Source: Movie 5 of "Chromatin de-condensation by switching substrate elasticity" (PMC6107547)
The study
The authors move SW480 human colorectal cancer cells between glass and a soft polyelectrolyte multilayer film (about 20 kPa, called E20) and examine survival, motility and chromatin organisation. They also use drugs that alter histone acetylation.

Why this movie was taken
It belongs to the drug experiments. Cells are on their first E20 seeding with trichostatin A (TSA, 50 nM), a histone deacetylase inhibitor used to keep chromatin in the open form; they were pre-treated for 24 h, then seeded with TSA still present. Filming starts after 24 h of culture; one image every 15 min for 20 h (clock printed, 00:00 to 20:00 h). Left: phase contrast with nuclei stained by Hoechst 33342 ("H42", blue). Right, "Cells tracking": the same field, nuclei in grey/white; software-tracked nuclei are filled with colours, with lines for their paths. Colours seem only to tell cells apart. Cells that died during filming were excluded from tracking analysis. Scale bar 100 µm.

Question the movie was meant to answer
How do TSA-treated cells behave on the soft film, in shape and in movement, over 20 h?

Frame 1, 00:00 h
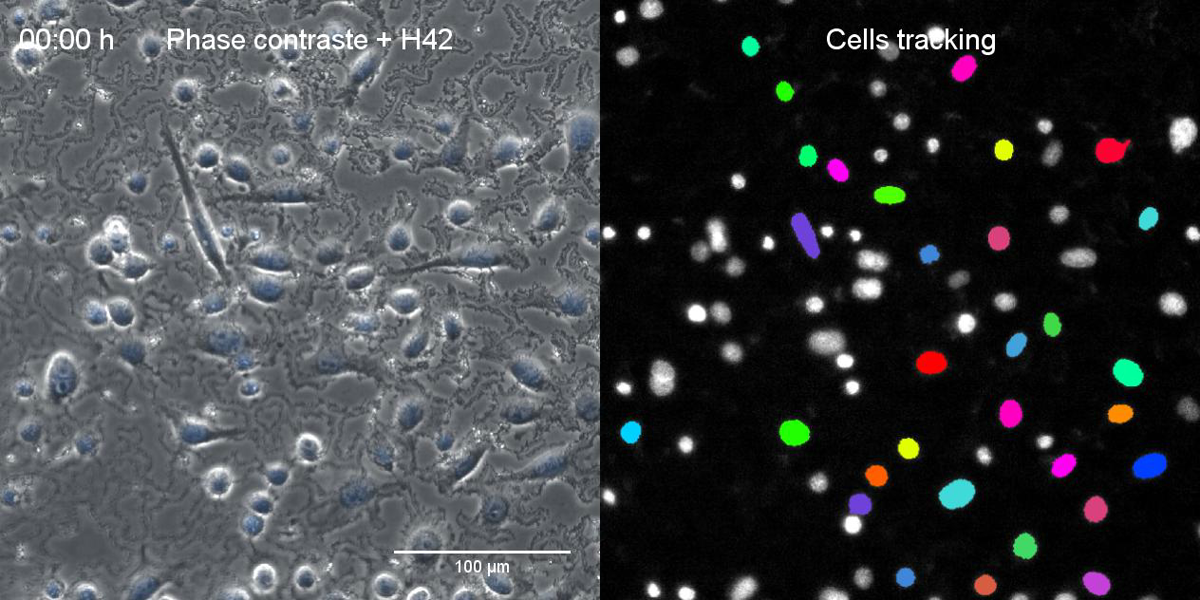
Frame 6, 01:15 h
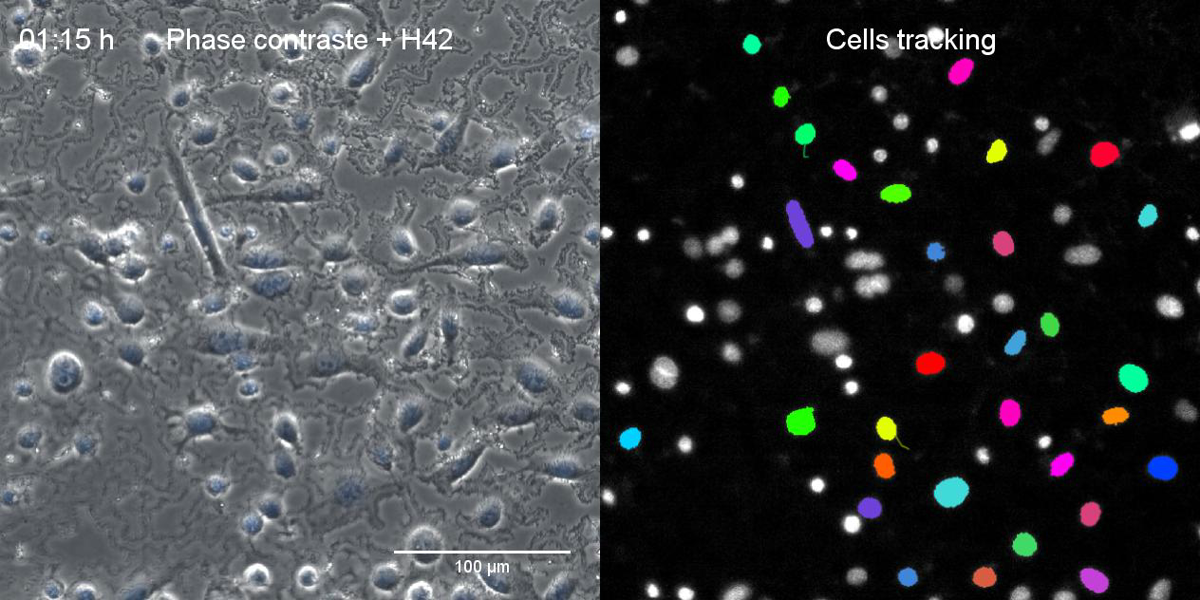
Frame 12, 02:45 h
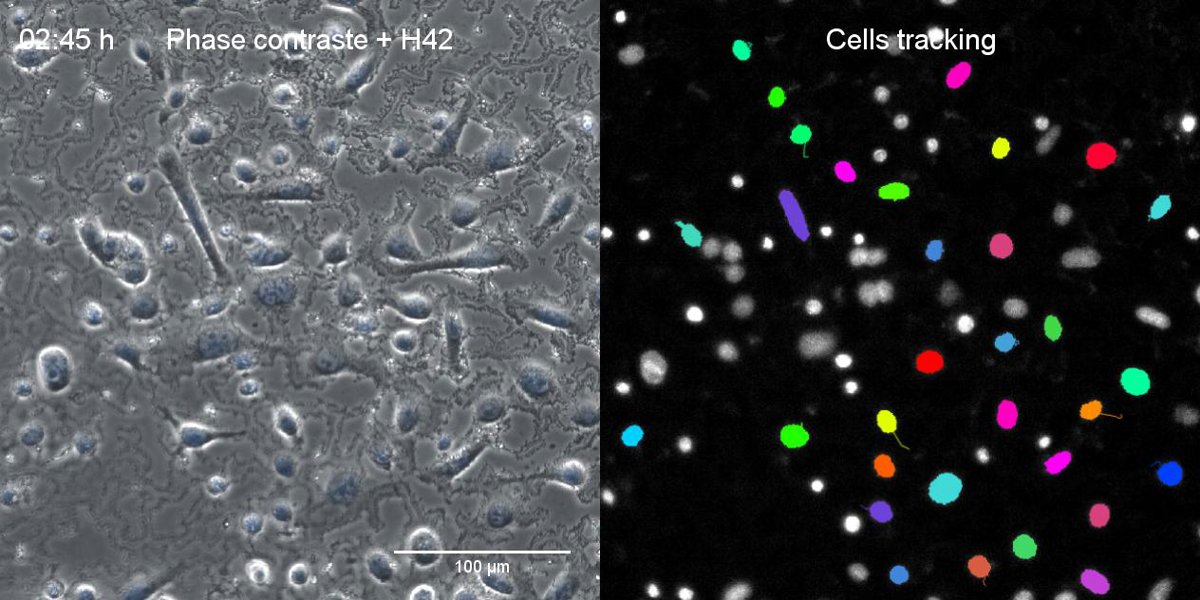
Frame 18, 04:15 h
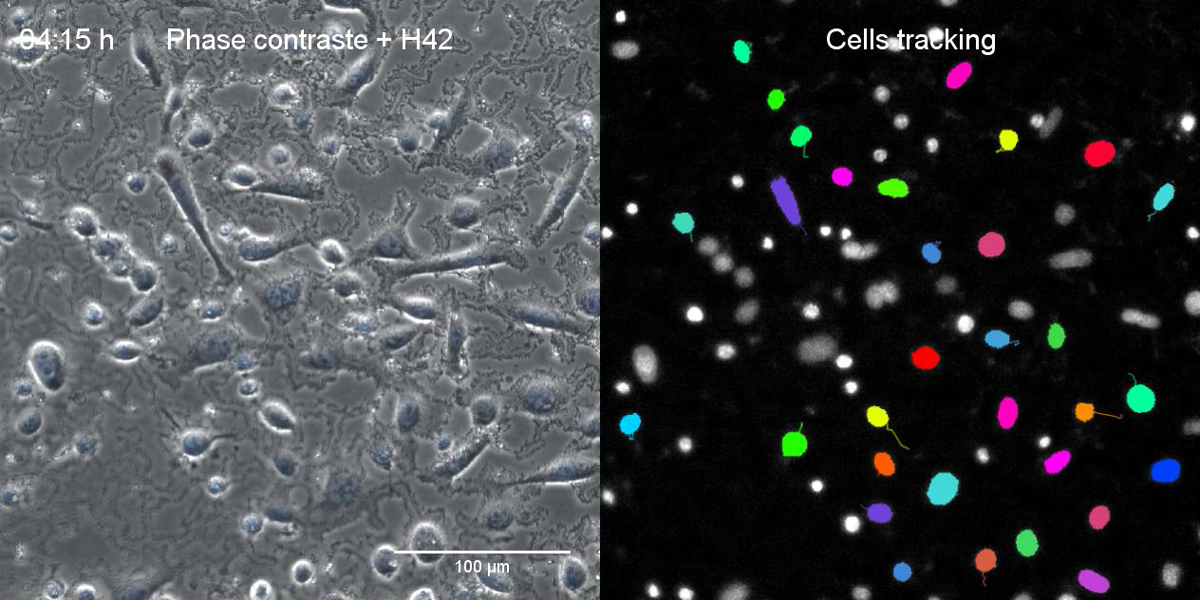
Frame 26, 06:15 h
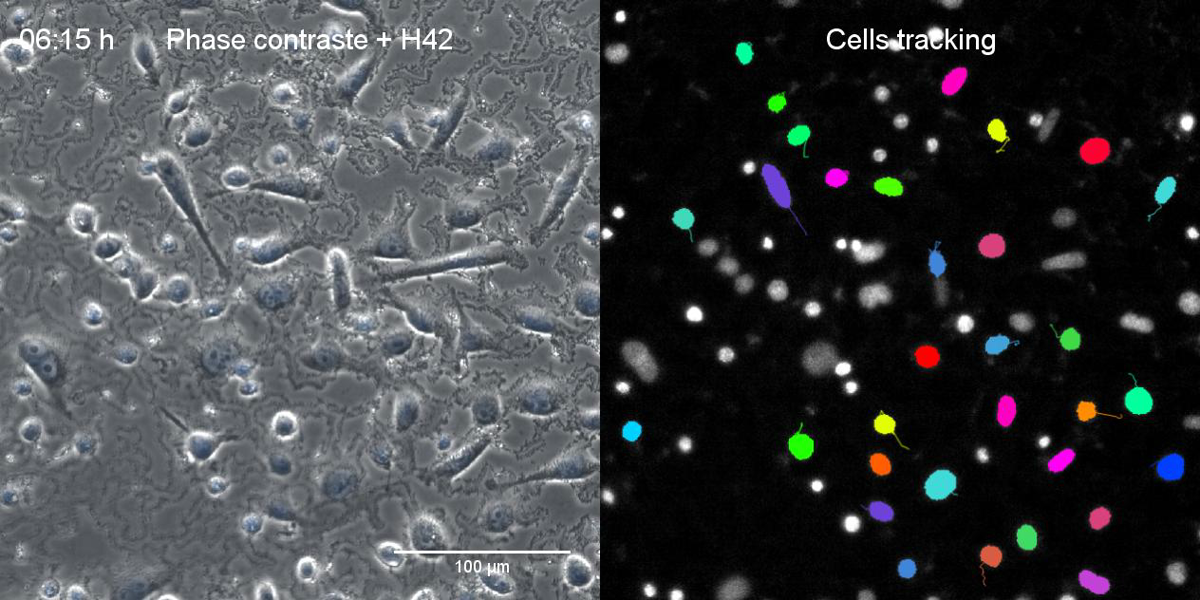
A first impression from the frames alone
The longest tracked displacement is a nucleus moving inside its own cell's footprint. The rod-shaped nucleus moves about 47 µm toward the broad end, the thin tail releases at 09:30-09:45 h, and the cell ends as a rounded body roughly where the upper part of the original spindle lay. The cell therefore seems to have moved its nucleus along its length and then recoiled, without crawling onto new film. Nuclear tracking would score it as the most motile tracked cell. The slow slide before tail release looks like active pulling or pushing of the nucleus, separate from the later recoil. That slide is itself a little-studied behaviour on soft film.

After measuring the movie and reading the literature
Nucleus slides along an almost stationary spindle cell
In one drug-treated colon cancer cell on soft film, the nucleus slid about 33 µm along the cell over seven hours while the tail stayed put and the front drew back, and only afterwards did the tail let go and the cell round up, so a program that tracks only nuclei called it motile before its front had advanced.

What was not tested comes first. Nothing in these movies perturbs motors or the nuclear anchor, there is no matched untreated cell, and the glass movie and other spindles in the field were not measured. Cause is open.

A migrating cell usually extends its front, brings up its nucleus and then releases its tail. In one cell of this movie these steps come apart. At 00:00 the nucleus sits low in a roughly 90 µm spindle with a thin process reaching up. Over seven hours the rod-shaped nucleus travels 33 µm up the cell at mostly 4-6 µm/h. The tail tip stays fixed and the front tip draws back by 11 µm. The body centroid moves 11 µm, and a bright granule is left behind. After a pause of about 2.75 hours the tail lets go at frame 40; by frame 45 the cell has recoiled and rounded, carrying the nucleus a further 13.5 µm. Drift is about 1 µm. Slide and recoil are separate events.

Several measurements limit the claim. Cytoplasm moves too: the front swells as the rear thins, so this is translocation of nucleus and cell body. The final body lies within the original axial span but only 22-37% within the original area, because it rounded sideways. Its centroid ends 33 µm from the start, so the cell as a whole did relocate. The outlines were drawn once, by hand.

A second, untracked spindle in the field repeats the slide in part: its nucleus covers about 40 µm while its tail stays, but its front also extends. Thus the slide is seen in 2 of 2 selected spindles here, without front advance in 1 of 2, and the full sequence in 0 of 5 other movies scanned by eye.

The paper scores a cell as motile when its nucleus leaves an 11.4 µm circle. This cell passes at 02:15 h, before its front had advanced or its tail released. Its body centroid would pass later, at recoil, so the class would be unchanged and only its timing differs. It has the largest net displacement of 31 tracked cells, but not the largest path. Fig 6A draws the track without comment. I see no basis for doubting the paper's 59%.

The behaviour is known. Schwann nuclei travel along a process before the rear retracts (PMC3522601), and glioma nuclei shuttle inside bipolar cells independently of the cell centroid (PMC3972233). What remains is one clear example in a colorectal line on soft film. Outlining every tracked cell, with dynein or myosin inhibited, would test the rest.

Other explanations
1. Ordinary crawling with late tail release. For: broad front, tail snap, body centroid ends 33 µm away; it is what one Movie 6 cell and the purple Movie 4 cell do, and it may fit much of the second spindle. Against, in this cell: the front tip retreats 11 µm and never passes its start. About 15%.
2. Elastic recoil explains everything. Against: 33 of 47 µm happens with the tail attached. It can explain the last 13.5 µm. Under 5% for the slide.
3. Drive by cytoplasmic flow or shape change rather than pulling on the nucleus. For: body material shifts forwards with the nucleus. Not separable here from active pulling; about 40% as the drive, compatible with the main description.
4. Drift, identity swap or tracker artefact. Against: drift about 1 µm; same rod in phase and Hoechst in every frame viewed. Under 1%.
5. TSA-softened chromatin as cause. Untested: Movie 2 cells are round or dying, so no matched control.

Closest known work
Nearest opened: PMC3522601, Schwann cells: a long process is sent out, the nucleus moves from one end to the other by more than 100 µm, then the back retracts. Same sequence; differs in cell type and laminin substrate.
PMC3972233 (opened; correction PMC4079688 opened): glioma cells made bipolar on printed lines; C6 nuclei shuttle with no coupling to the cell centroid; dynein needed, myosin II dispensable. It cites earlier 'auto-reverse nuclear migration' in glioma cells and fibroblasts. Differs: forced shape, oscillation, about 30 µm/h against 4-6 here.
Abstract only: PMC7490296 (two-step neuronal migration); PMC6627020 (HT1080 with TSA in 3D pores); PMC10936625 (TSA slows 3T3).
What is left as new: one clear example in a colorectal line on unpatterned soft film under TSA, plus a caution for nucleus-only scoring. No new mechanism.

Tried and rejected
- 'Nuclear tracking falsely calls this cell motile': narrowed. At frame 10 the nucleus leaves the 11.4 µm circle before any front advance or tail release, and at frame 28 the body centroid has moved 11.1 µm, just under the limit. After recoil the body centroid has moved 31-33 µm, so body tracking would also end as class 1. Timing changes; the final class does not.
- 'Most motile tracked cell': true for net displacement only. Path is 91 µm (about 4.6 µm/h) against 293 µm for the yellow cell, and below the paper's class 1 mean of 6.1 µm/h. Path sums include mask noise.
- 'Final body on the old footprint': true along the axis, not by area (22-37%).
- Movie 4 lower-left spindle: nucleus shifts about 13 px in frames 5-13, drifts back, cell shortens; frame 1 merged with a neighbour; not counted.
- Granule after frame 12, and second spindle after about frame 66 (crop edge): unreliable, discarded.

